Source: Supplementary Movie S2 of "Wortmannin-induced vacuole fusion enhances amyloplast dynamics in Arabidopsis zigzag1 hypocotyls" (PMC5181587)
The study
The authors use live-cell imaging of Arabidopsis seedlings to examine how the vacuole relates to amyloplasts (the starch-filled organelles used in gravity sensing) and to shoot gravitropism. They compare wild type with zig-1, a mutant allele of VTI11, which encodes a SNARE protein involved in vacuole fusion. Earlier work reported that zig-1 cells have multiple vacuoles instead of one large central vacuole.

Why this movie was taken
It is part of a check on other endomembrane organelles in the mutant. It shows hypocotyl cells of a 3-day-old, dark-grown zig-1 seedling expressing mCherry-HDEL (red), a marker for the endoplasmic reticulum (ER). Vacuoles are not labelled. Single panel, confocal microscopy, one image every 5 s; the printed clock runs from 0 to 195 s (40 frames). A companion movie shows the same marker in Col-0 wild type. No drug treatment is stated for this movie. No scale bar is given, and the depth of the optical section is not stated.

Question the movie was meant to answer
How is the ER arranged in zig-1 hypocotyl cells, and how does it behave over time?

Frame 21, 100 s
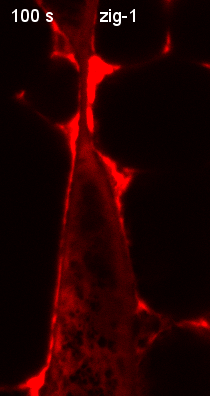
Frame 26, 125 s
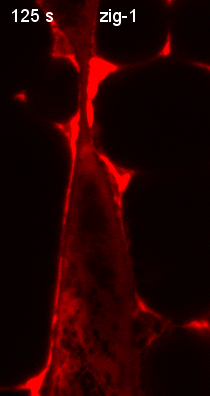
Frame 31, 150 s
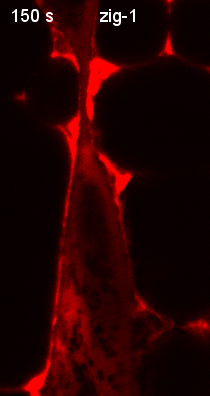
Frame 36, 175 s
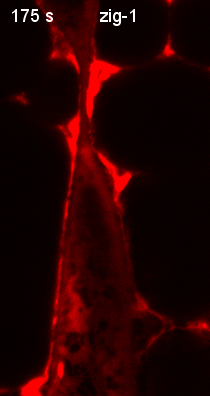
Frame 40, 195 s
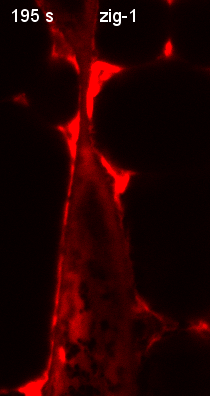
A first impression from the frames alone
A single tiny gap stays almost fixed for about a minute while the ER sheet around it changes shape. Frames: one small round gap is present at nearly the same place from 120 to 185 s. Meanwhile the patch edge moves past it, so the gap goes from the border to being largely surrounded by ER. Nearby gaps rarely last more than one or two images. Known: plant ER has persistent nodes anchored to the plasma membrane, and organelles can pause beside them. Inference: this could be a tethered organelle (a Golgi body or peroxisome, for example) or a stable hole in the sheet held by a fixed site. The sheet may have spread around a fixed object that was already there.

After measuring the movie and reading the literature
A small organelle-sized gap lingers in an ER patch
In one mutant cell, one round dark gap, possibly an unlabelled organelle, stayed within about 3 pixels for roughly 100 seconds while the surrounding endoplasmic reticulum filled in and reshaped, but wild type also has long-lasting gaps.

The question was whether a single small gap stays fixed in the cortical ER of a zig-1 hypocotyl cell while the sheet changes around it, held perhaps by a tethered organelle. What the gap is, and what holds it, cannot be tested in a movie with only an ER label. One gap in one cell was followed.

The gap is real. It is visible in all 14 frames from 120 to 185 s, and kymographs extend it to roughly 100 s, up to the end. A general tracker links it in 20 of 21 frames, and shuffled frame order yields very few such tracks. A stricter detector splits it into shorter pieces, so its full lifetime leans on the kymograph and fits.

Several parts of the description fail. The gap is not fixed: it drifts about 3 px while nearby walls move less or the other way, which argues against a rigid wall-anchored site. The patch edge does not sweep past it; the gap stays at the border, ER fills in on its south side, and its north-east side re-opens at the end. It was not demonstrably there first: it separates from a larger dark body passing at 75-90 s. I also tested whether it travels with the patch. The raw correlation with the patch edge is mainly a shared time trend and is inconsistent once detrended, so I make no such claim.

Long-lived gaps are a minority but not unique. Wild type has them too: 23 of 5161 small-gap tracks last at least 18 frames, against 2 of 1126 in zig-1. The ordering between genotypes changes with the detector, and many WT examples are mesh openings or blurred. With one movie each, no mutant effect can be claimed.

The likeliest explanation is an unlabelled organelle pausing at the patch rim. Its relative darkness is steady, and its guessed size fits. Its width, however, changes with surrounding brightness, so an empty opening in the sheet remains a serious rival.

The source paper reports cortical ER enrichment and slow ER aggregates in zig-1. Fig. 6G shows gaps in dense ER, but as a still, and the passages read do not discuss them. Elsewhere, a labelled peroxisome has been shown lodged on a broad ER patch for 13 frames about 8 s apart, and Golgi stacks sit in ER cavities. All that remains new is one more, unlabelled example in this mutant. Two-colour imaging with organelle markers would decide.

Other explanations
1. Empty stable opening in the ER sheet: about 22%. FOR: HDEL cannot distinguish empty from filled; width varies with the rim. AGAINST: it separates from a moving dark body; reported nanoholes are sub-diffraction and highly dynamic (abstract).
2. Strictly wall- or plasma-membrane-fixed object: about 5%. AGAINST: about 3 px drift, walls move less or oppositely. A loose tether is untested.
3. Different gaps successively in the spot: about 5%. FOR: the strict detector breaks the track; 5 s sampling permits exchange. AGAINST: continuous stripe, shuffled control.
4. Artefact: about 3%. AGAINST: contrast, no duplicate frames, drift unlike a fixed pixel.
The zig-1-specific version is separate and unsupported.

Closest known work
Nearest: PMC3721060 (opened by keyword passages). Arabidopsis peroxisomes with labelled ER; one 'shows the least movement' across 13 frames about 8 s apart and 'remains lodged on a broad patch of ER membrane'. Same: organelle near-still in an ER patch for about 100 s. Differs: organelle labelled; not zig-1. Left as new: only a single unlabelled example in zig-1, with ER filling on one side.
PMC7322076 (opened): Golgi stacks sit in ER-network cavities and stay there as they move. Cotyledon, faster imaging.
PMC10656550 (opened): cites earlier work that some Golgi bodies pause; ER gaps not addressed in passages read.
PMC5853478 (opened): Golgi-ER tethering by optical trap.
PMC4033215 (opened): persistent ER and possible anchor sites, not gaps.
PMC6395764 (opened): measures polygonal regions and persistency, not single gaps, in passages read.
PMC13193348 (opened): holes in plant cisternae inferred from texture, not timed.
PMC6314542 (abstract only): dynamic sub-diffraction nanoholes in mammalian sheets.
PMC7094074 (abstract only): ER remodels round fixed nodes.

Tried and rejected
- Movement with the patch: raw correlations with patch edge (0.62, 0.67; 0.53, 0.70 after removing bad fits) come largely from a shared time trend. From f20, detrended r is 0.20 and -0.17, first-difference r 0.28 and 0.34; from f22, detrended r is 0.48 and -0.24. Inconsistent, so withdrawn.
- Constant size: narrowed, because sigma varies 1.19-1.94 px with surrounding brightness.
- Texture block matching gave shifts from 0 to the search limit and settles nothing.
- Backward tracking in a check jumped to the neighbouring gap before f22; it also failed at f40. Replaced by fits from f39 back and a separate f40 fit.
- f26 fit merged with a neighbouring gap; excluded in a check.
- Trackers: two silent failures. Track counts depend on detector and link distance. In a check the target appears at 2.3 px (f21-38) but not among the longest at 1.5 px.
- Strictly fixed object: rejected by drift.

